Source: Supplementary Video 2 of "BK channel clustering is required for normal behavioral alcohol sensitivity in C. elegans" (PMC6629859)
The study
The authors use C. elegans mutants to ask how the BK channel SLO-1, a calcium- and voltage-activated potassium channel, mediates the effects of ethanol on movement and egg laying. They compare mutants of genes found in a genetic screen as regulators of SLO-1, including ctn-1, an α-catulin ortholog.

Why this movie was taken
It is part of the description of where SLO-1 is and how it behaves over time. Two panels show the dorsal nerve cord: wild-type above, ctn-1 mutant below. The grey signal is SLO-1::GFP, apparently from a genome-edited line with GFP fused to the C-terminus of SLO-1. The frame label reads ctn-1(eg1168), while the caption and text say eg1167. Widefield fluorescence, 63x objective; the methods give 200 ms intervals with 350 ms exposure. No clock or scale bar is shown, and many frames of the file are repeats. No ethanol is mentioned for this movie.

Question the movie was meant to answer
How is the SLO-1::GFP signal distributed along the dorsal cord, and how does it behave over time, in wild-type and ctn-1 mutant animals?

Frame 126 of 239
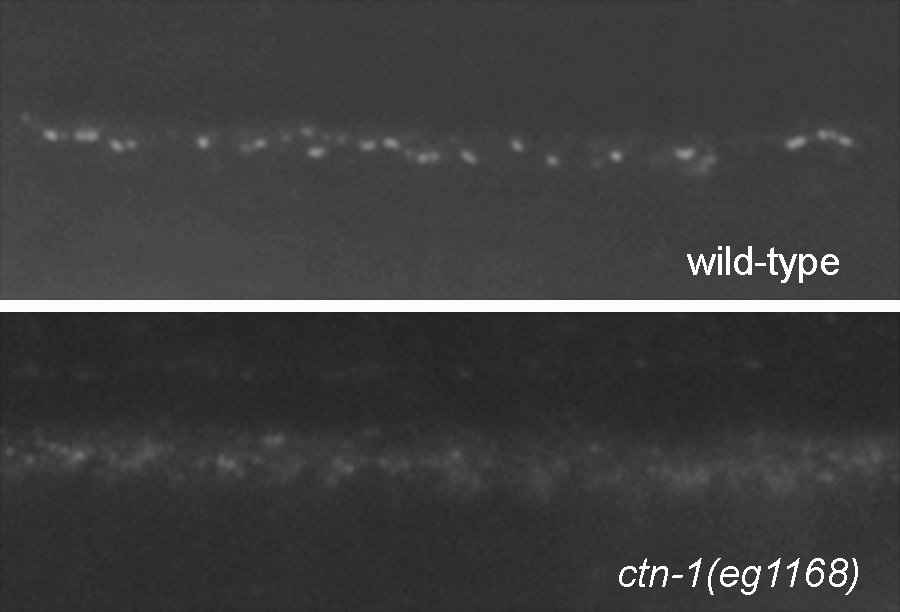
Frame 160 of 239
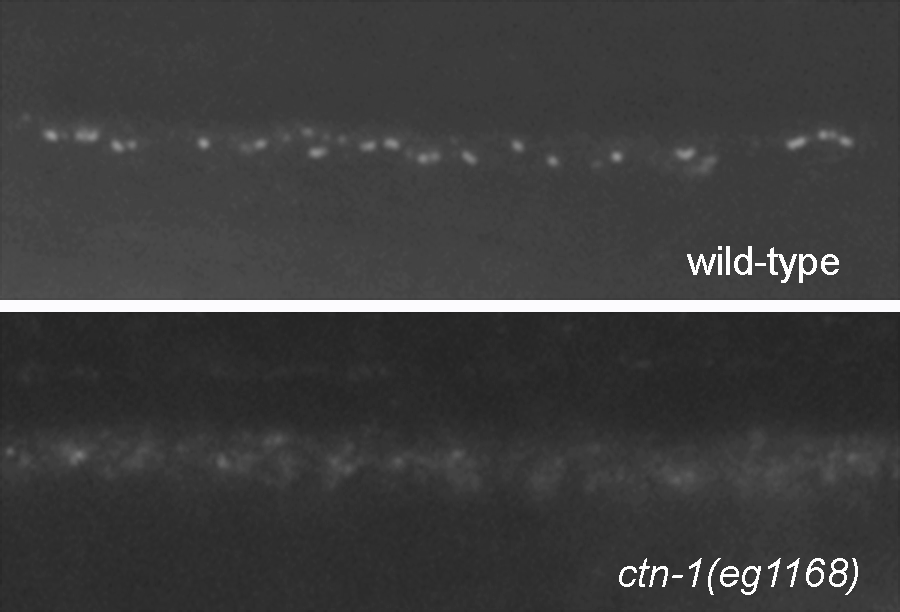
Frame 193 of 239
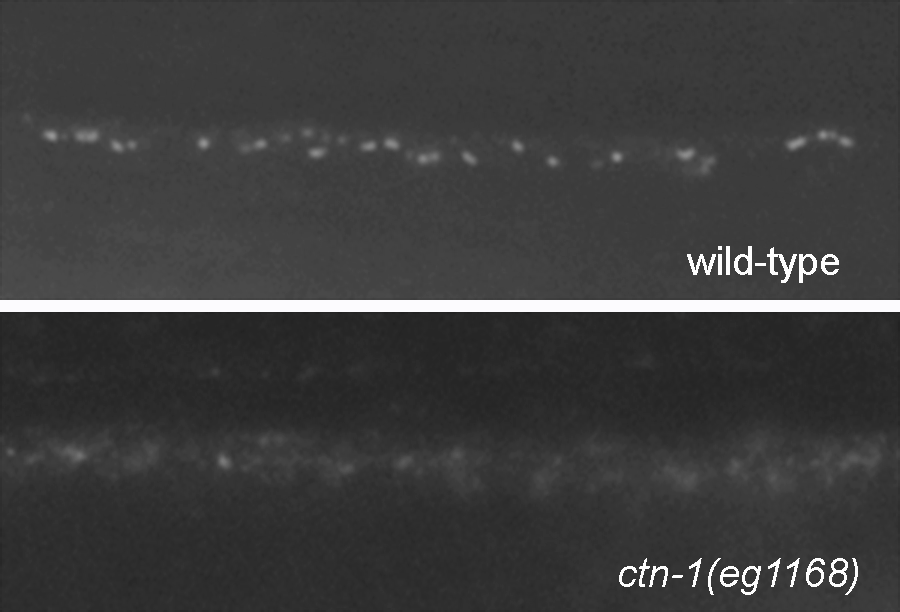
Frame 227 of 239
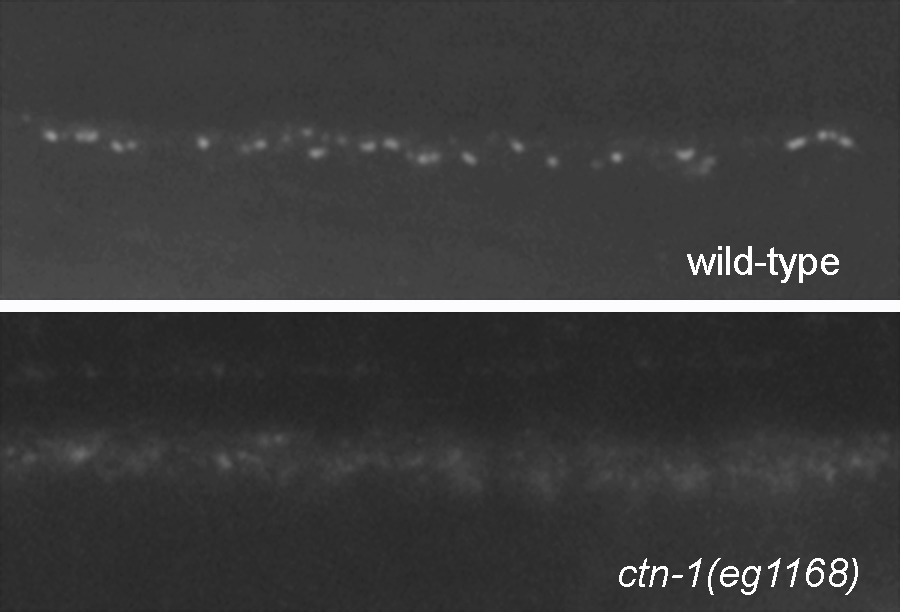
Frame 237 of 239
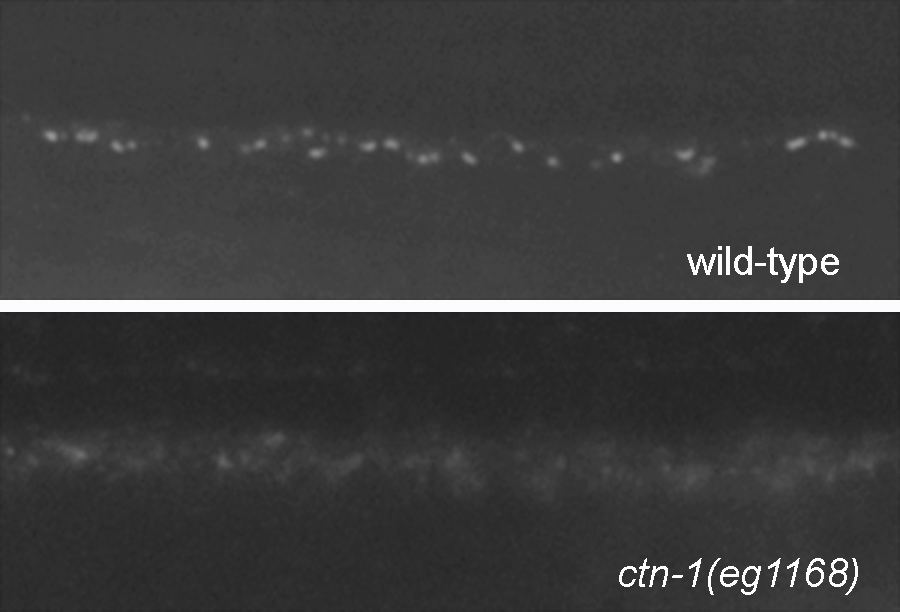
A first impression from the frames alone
A parked SLO-1::GFP spot leaves its site and makes a long one-way run outside the main cord. Seen: a dim spot stays parked through about frame 121, then appears progressively further along the faint line, always in the same direction. It crosses about a quarter of the imaged length by about frame 222, while other spots on the line stay put, which rules out whole-animal drift. Inference: a motor-driven vesicle carrying SLO-1. The background predicts a placement phenotype in ctn-1, not visible traffic. One run in one animal cannot show whether this is ordinary delivery or a result of failed tethering.

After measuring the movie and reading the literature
A parked channel spot makes a directed run
In one ctn-1 mutant worm, most of a parked spot of fluorescent BK channel leaves its site and travels one way at nearly constant speed for roughly 8-10 micrometres along a faint line beside the main dorsal cord, as cargo carried by a motor would; this was seen once.

What could not be tested comes first. There is no motor mutant, neurite marker, GFP-negative animal or wild-type view of the same line in these files, so cause and mechanism are untested. The count is one clear run in one ctn-1 animal.

Without alpha-catulin (CTN-1), SLO-1 channels fail to gather in presynaptic clusters. The paper calls the leftover signal "highly mobile" and favours diffuse, unanchored channels. Does one dim spot instead make a directed run?

It does. A kymograph of the faint line beside the cord shows one continuous slope. The spot stays near x=470 for 26 of 50 distinct images, leaves at file frame 126, and covers 26% of the field by frame 222 at 11.2 px per image, r2=0.997. A tracker with no direction prior finds 24 of 24 steps one way, though its narrowest window loses the spot near the end. A blind scan scores 14.3, against at most 8.6 in shuffles. Path points are bright only as the spot passes, and neighbours and cord stay in place.

The first reader missed that departure is partial: about a third of the signal stays at the site. The runner brightens after crossing another patch, but that patch did not dim and an uninvolved spot brightened as much, so pick-up is not claimed.

Constant one-way motion on a line is not diffusion. With an inferred scale the speed is about 0.6-0.8 um/s, near worm dense-core vesicles at 0.9-1.3 um/s. A motor-driven SLO-1 carrier is the best explanation (about 80%). Motor, polarity and the identity of the line are unknown; a neurite is likeliest, but muscle also holds SLO-1.

Whether ctn-1 matters cannot be told. The one wild-type animal shows no run, and injected runs are found there, but no matching line is visible. The nearest earlier paper says ctn-1 organises SLO-1 at terminals and is not needed to transport it there, so ordinary traffic is the simpler reading. The other movie is behavioural. A slower streak in the main cord is tentative.

The source reports mobility in general; the passages and figures opened show no run. My searches of open papers found no live track of SLO-1 carriers in worm axons. Axonal cargo runs are well known, so this is one further cargo example. It implies only that at least this spot was not freely diffusing. Decisive tests: matched wild-type and ctn-1 imaging of the same line with a neurite marker, and motor mutants.

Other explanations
1. Lateral diffusion of unanchored SLO-1, the paper's reading of the mobile signal as a whole: about 3% for THIS spot. Against: r2 0.997, 24 of 24 steps one way without a direction prior. This does not bear on the rest of the mobile signal.

2. Stationary spots blinking in sequence: about 2%. Against: lag test, shuffle null.

3. Whole-animal drift: under 1%. Against: stable cord and resident spots.

4. Autofluorescent granule or body-cavity particle: about 5%. For: no GFP-negative control. Against: 1 px scatter about a line, starts from a parked site on it.

5. Carrier moving inside muscle or hypodermis: about 10%; still transport, not axonal. For: SLO-1 forms rows in muscle (Figs 3-4, Supp. Fig. 2). Against: muscle signal in ctn-1 is described as transient spots.

The remainder is unassigned.

Added claim, not a rival: failed ctn-1 tethering caused the departure, about 10%. For: ctn-1 is required for clustering. Against: 1 event, no matched wild-type line, and earlier work says ctn-1 is not needed for transport.

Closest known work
NEAREST OPENED: PMC6629859 (source): same movie; general mobility stated, diffuse channels favoured. Left as new: one measured, directed run of a discrete SLO-1::GFP spot from a parked site.

PMC4411755 (opened): ctn-1 organises SLO-1 at DA/DB presynaptic terminals, "but not for transporting SLO-1 to the presynaptic regions". Same channel and mutant gene; no transport imaging in passages read.

PMC3554613 (opened): same kind of movement in DB motor neurons, other cargo (dense-core vesicles).

PMC4199485 (opened): synaptic-vesicle runs and pauses in touch neurons; other cargo.

PMC5295816 (opened by keyword): SLO-1 ER exit; its Video 1 shows mobile ERG-28, not SLO-1 runs.

PMC2928805 (opened by keyword): ctn-1 and BK localization; no live transport in the matches. PMC7299407 (opened by keyword): no match.

Abstract only: PMC7873188, synaptic vesicle precursors pause and resume; PMC9970094, NaV1.8 anterograde transport in cultured neurons.

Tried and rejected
WENT AGAINST A WIDER READING:
- Pick-up en route: the crossed patch did not dim and another resident spot brightened as much. Dropped.
- More runs on the line: next best 8.3, inside the shuffle range 6.8-8.6. Not claimed.
- Run end: one of three search windows loses the spot after x=222.
- Wild-type comparison: no track (best 5.3-7.5 in drift-corrected rows; 0 runs in 1 animal), and injected runs of amplitude 5, 8, 11 score 11.4-15.0. But no comparable faint line was found there: row contrast about 2 or less at most rows off the cord, about 4 at the edges, against about 5-6 for the ctn-1 line. So it is not a test of ctn-1.
- ctn-1 main cord: injected runs are weak at y about 462-472 (7.9-9.2 at amplitude 8), so dim runs could be missed.

TENTATIVE: a slower leftward streak in the ctn-1 main cord (-5 px/image) scores 10.5 against 6.7-8.0 in 12 shuffles. Shuffling also destroys slow wandering, so directed motion is not shown.

RULED OUT: drift and splicing; blinking; chance.

The z column in a check used a wrong noise value; 1.1 from a check replaces it.

